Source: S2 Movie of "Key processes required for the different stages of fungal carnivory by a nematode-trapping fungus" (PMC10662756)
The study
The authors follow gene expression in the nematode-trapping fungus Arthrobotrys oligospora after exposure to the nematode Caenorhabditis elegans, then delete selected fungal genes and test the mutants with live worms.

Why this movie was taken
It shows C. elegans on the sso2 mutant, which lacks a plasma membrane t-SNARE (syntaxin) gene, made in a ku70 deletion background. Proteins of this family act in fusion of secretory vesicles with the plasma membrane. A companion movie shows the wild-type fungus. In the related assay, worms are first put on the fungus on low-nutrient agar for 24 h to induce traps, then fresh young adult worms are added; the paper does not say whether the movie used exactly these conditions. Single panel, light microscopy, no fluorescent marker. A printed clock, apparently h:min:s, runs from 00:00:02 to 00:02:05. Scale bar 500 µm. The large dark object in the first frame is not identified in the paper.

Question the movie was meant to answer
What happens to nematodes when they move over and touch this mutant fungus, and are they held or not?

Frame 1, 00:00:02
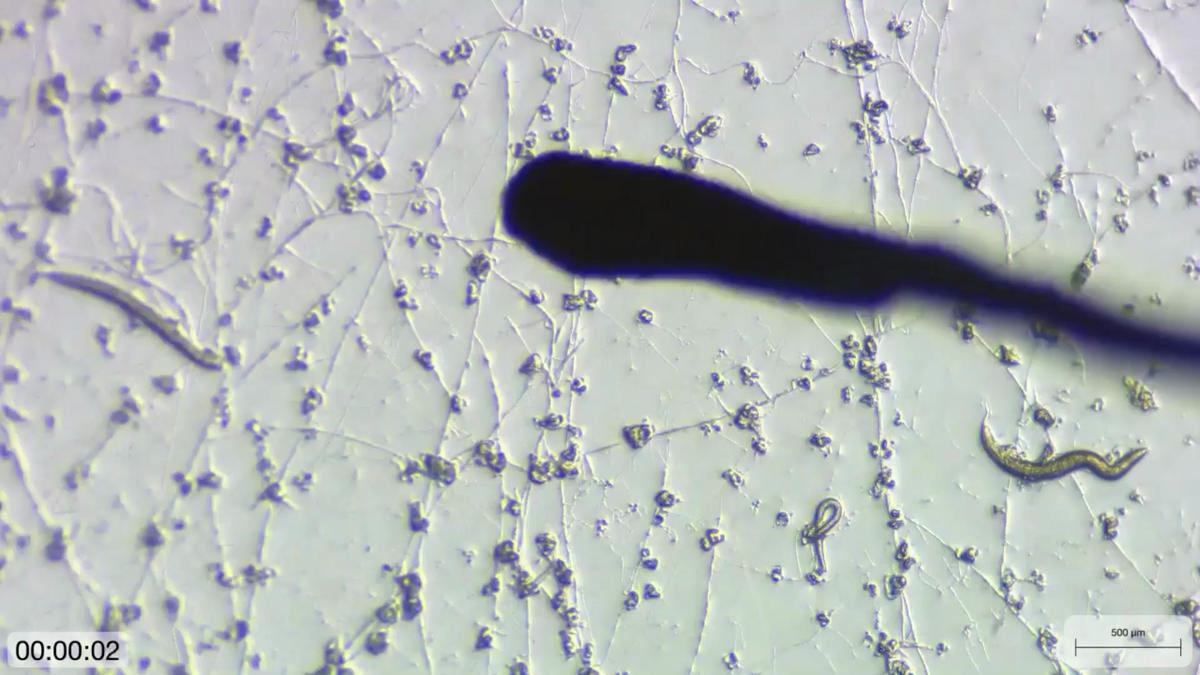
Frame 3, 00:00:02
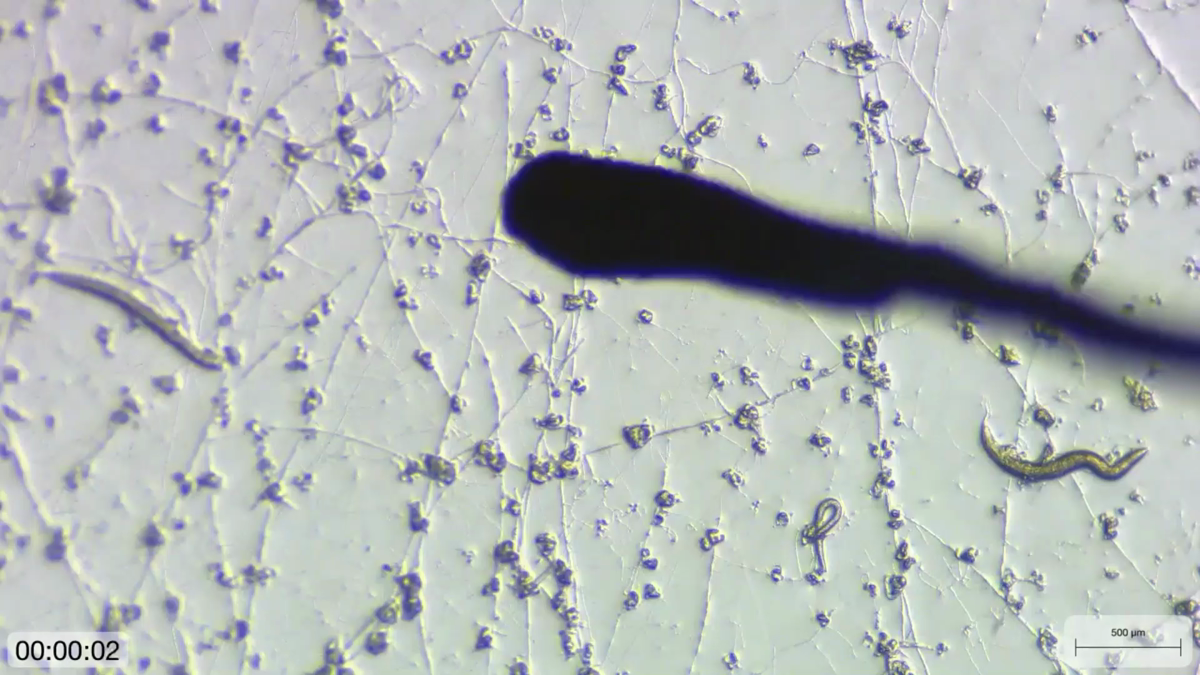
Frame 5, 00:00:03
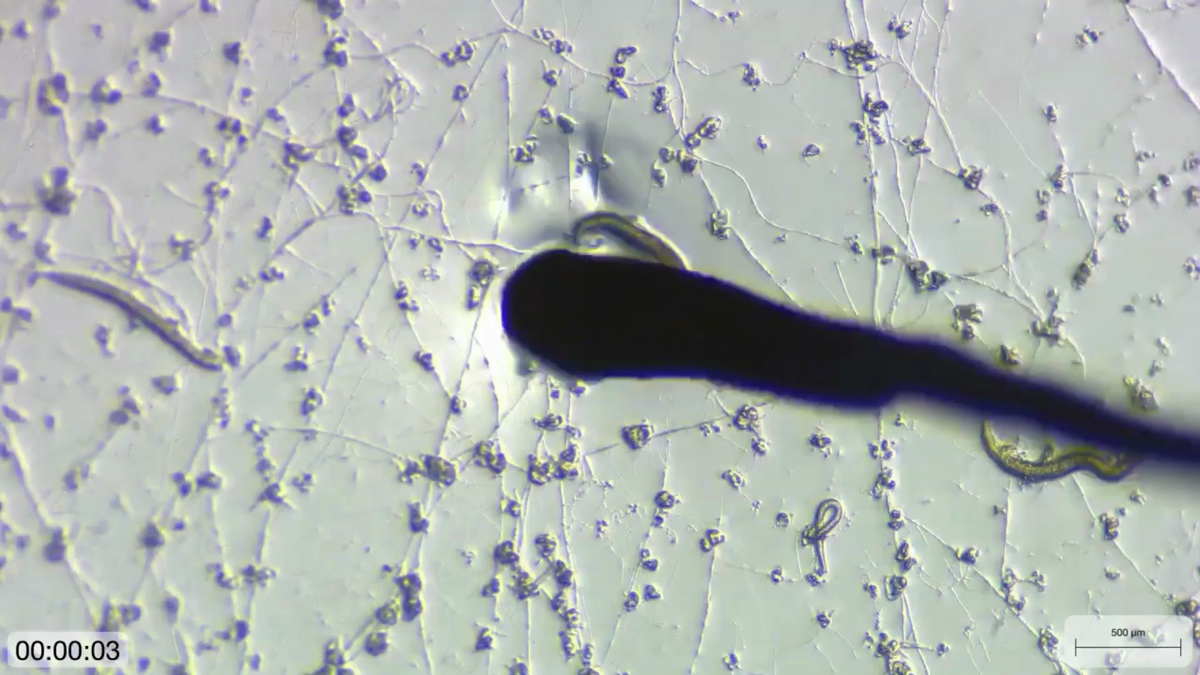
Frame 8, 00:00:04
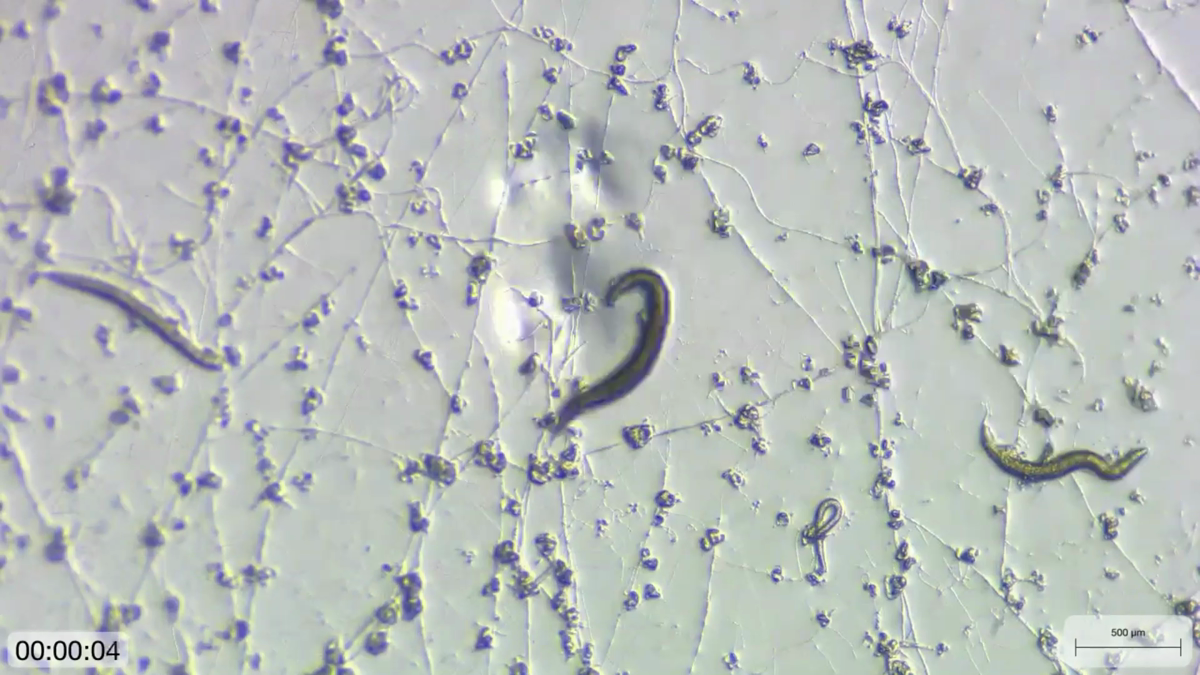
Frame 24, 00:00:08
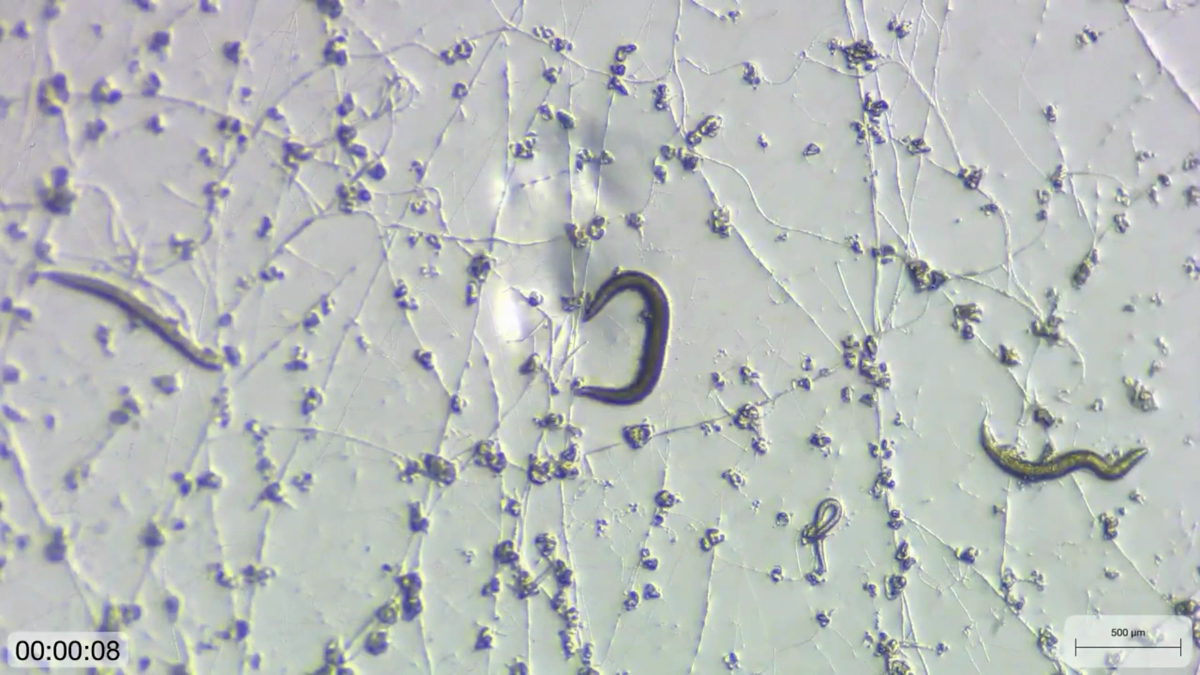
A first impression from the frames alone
Only the freshly delivered worm moves, although this mutant seems not to hold it. Seen: every resident worm that stays in view long enough to judge keeps its place and posture, across large and small animals, while the one delivered adult crawls freely for two minutes. The small end displacement of the bent adult fits a passive push. Inference: if traps simply lacked grip, some residents should still be crawling. Trap capture may therefore be slow or occasional instead of absent, taking long exposure or repeated contact, or worms may be weakened by something other than glue, such as a fungal toxin or starvation. Residents may also have been dead when placed, or live ones may have left the filmed area. This contrast is the main fact that a simple no-adhesion reading does not explain.

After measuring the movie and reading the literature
Still worms are probably yesterday's catch
On a fungus whose traps grip poorly, a freshly added worm crawls freely among motionless worms that were probably caught earlier, because these traps still catch about three worms in ten within ten minutes; no capture was filmed.

What was not tested comes first: no resident's capture, death or time on the plate was filmed, and no ku70 or trapless control exists among the movies. The cause of stillness is inferred.

The stillness itself is seen. Of eight resident bodies, seven were measured and none moves relative to nearby fungus beyond a few pixels; for the curved adult and small loop the limit is about 10 µm over two minutes. The other four were followed for shorter times, one for under three seconds. The delivered worm meanwhile roamed a box of 3.3 by 7.8 mm. A search of 64 registered frame pairs found one large mover, the delivered worm; small pale objects that changed were not each inspected. The curved adult's end shifted slightly as the delivered worm slid along it and stayed so, which suits a passive push.

The contrast is a puzzle only if the mutant has no grip. The paper does not say that. Its escape test lasts ten minutes, and Fig 3G shows about 70% free, so about three in ten are caught. Its Methods place about 200 worms a day earlier to induce traps. If residents came from such a batch, they had about 144 such periods. With a constant rate, which is an assumption, almost none should still crawl, while a worm with two minutes should usually be free.

By eye, trap-like structures clearly touch five of eight bodies and probably two more; one, the hook-shaped adult, shows no clear contact. One body is lobed as if digested. Against this, two look intact, traps are dense enough for chance contact, and fewer bodies were seen than 200 worms on a small plate might give. The same contrast appears in both comparison movies: on wild type, where the newcomer is held within seconds, and on tep1, where it crawls and later dwells at one spot.

Toxin, starvation, worms added dead or removal of free worms are not excluded, but none is required. Trapped wild-type worms also fall quiet in 15-20 minutes. The nearest outside result is the Aosec22 SNARE mutant, slow at 12 and 24 h but largely recovered by 36-48 h. Fig 5 has no sso2 data.

The first reader was right about the contrast and right to list slow or occasional capture, but not that it stands against weak adhesion: weak adhesion plus long exposure predicts it. What is left as new is small. Following worms for 24 h on sso2, ku70 and trapless fungus, with prodding, would settle it.

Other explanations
(1) Residents dead when placed, about 4%. FOR: history unfilmed. AGAINST: Methods add worms to induce traps and count survival of live ones; 5 of 8 touch traps. 
(2) Toxin or weakening before any capture, about 6%. FOR: E lacks clear trap contact, A and E look intact; fungal effectors and paralysis are discussed in the literature. AGAINST: no test here points to it; two minutes of crawling excludes only fast paralysis. Not testable from this movie. 
(3) Starvation or age alone, about 3%. FOR: low-nutrient agar. AGAINST: F's degraded look is not expected from a day's starvation (established knowledge). 
(4) Captured but alive and quiescent: wild-type-trapped worms stop struggling by 15-20 min. Compatible with the best explanation; dead and quiescent bodies cannot be told apart without prodding (only B was pushed, and it did not respond). 
(5) Selection: free residents removed or outside 70 mm². FOR: 8-10 bodies against about 20 expected on a 3-cm plate. It can act together with the best explanation and means the fraction finally caught is unknown. About 7% as the main cause. 
(6) Duplicate frames or registration artefact: rejected; the delivered worm moves millimetres in the same coordinates.

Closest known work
PMC10662756 (source, opened): same movie and mutant; its 30% capture in 10 min explains the contrast. Not discussed: the residents and the 24-h outcome. 
PMC9863257 (opened in passages), nearest outside paper: SNARE mutant Aosec22 captures fewer nematodes at 12 and 24 h, largely restored at 36 and 48 h. Same: delayed, not lost. Differs: another SNARE, with fewer and immature traps. 
PMC12205622 (opened in passages): wild-type-trapped worms quiescent by 15-20 min; cited penetration 30-40 min after adhesion. No sso2 data seen. 
PMC12237271 (opened in passages): prey mutants escape about 40% at 10 min; the defect is in the prey. 
PMC12377627 (opened in passages): trsA deletion delays penetration after trapping. 
Left as new: only the uncommented note that 7 of 8 measured resident bodies are still on one sso2 plate.

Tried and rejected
First registration script gave no output. Half-resolution phase correlation accumulated about 120 px error at loop closure; masked registration still differs from direct by up to about 30 px, so shifts were judged only against nearby fungus. First tracker jumped to resident B (its 9 mm path is wrong), replaced; the 21 mm path there is inflated by noise and not used. A check gave no output. Direct registration 175-376 failed (0.17). My earlier statement that no second worm was seen rested on contact sheets; it now rests on a check. My earlier 85% was lowered after counting trap contact (E without clear contact).

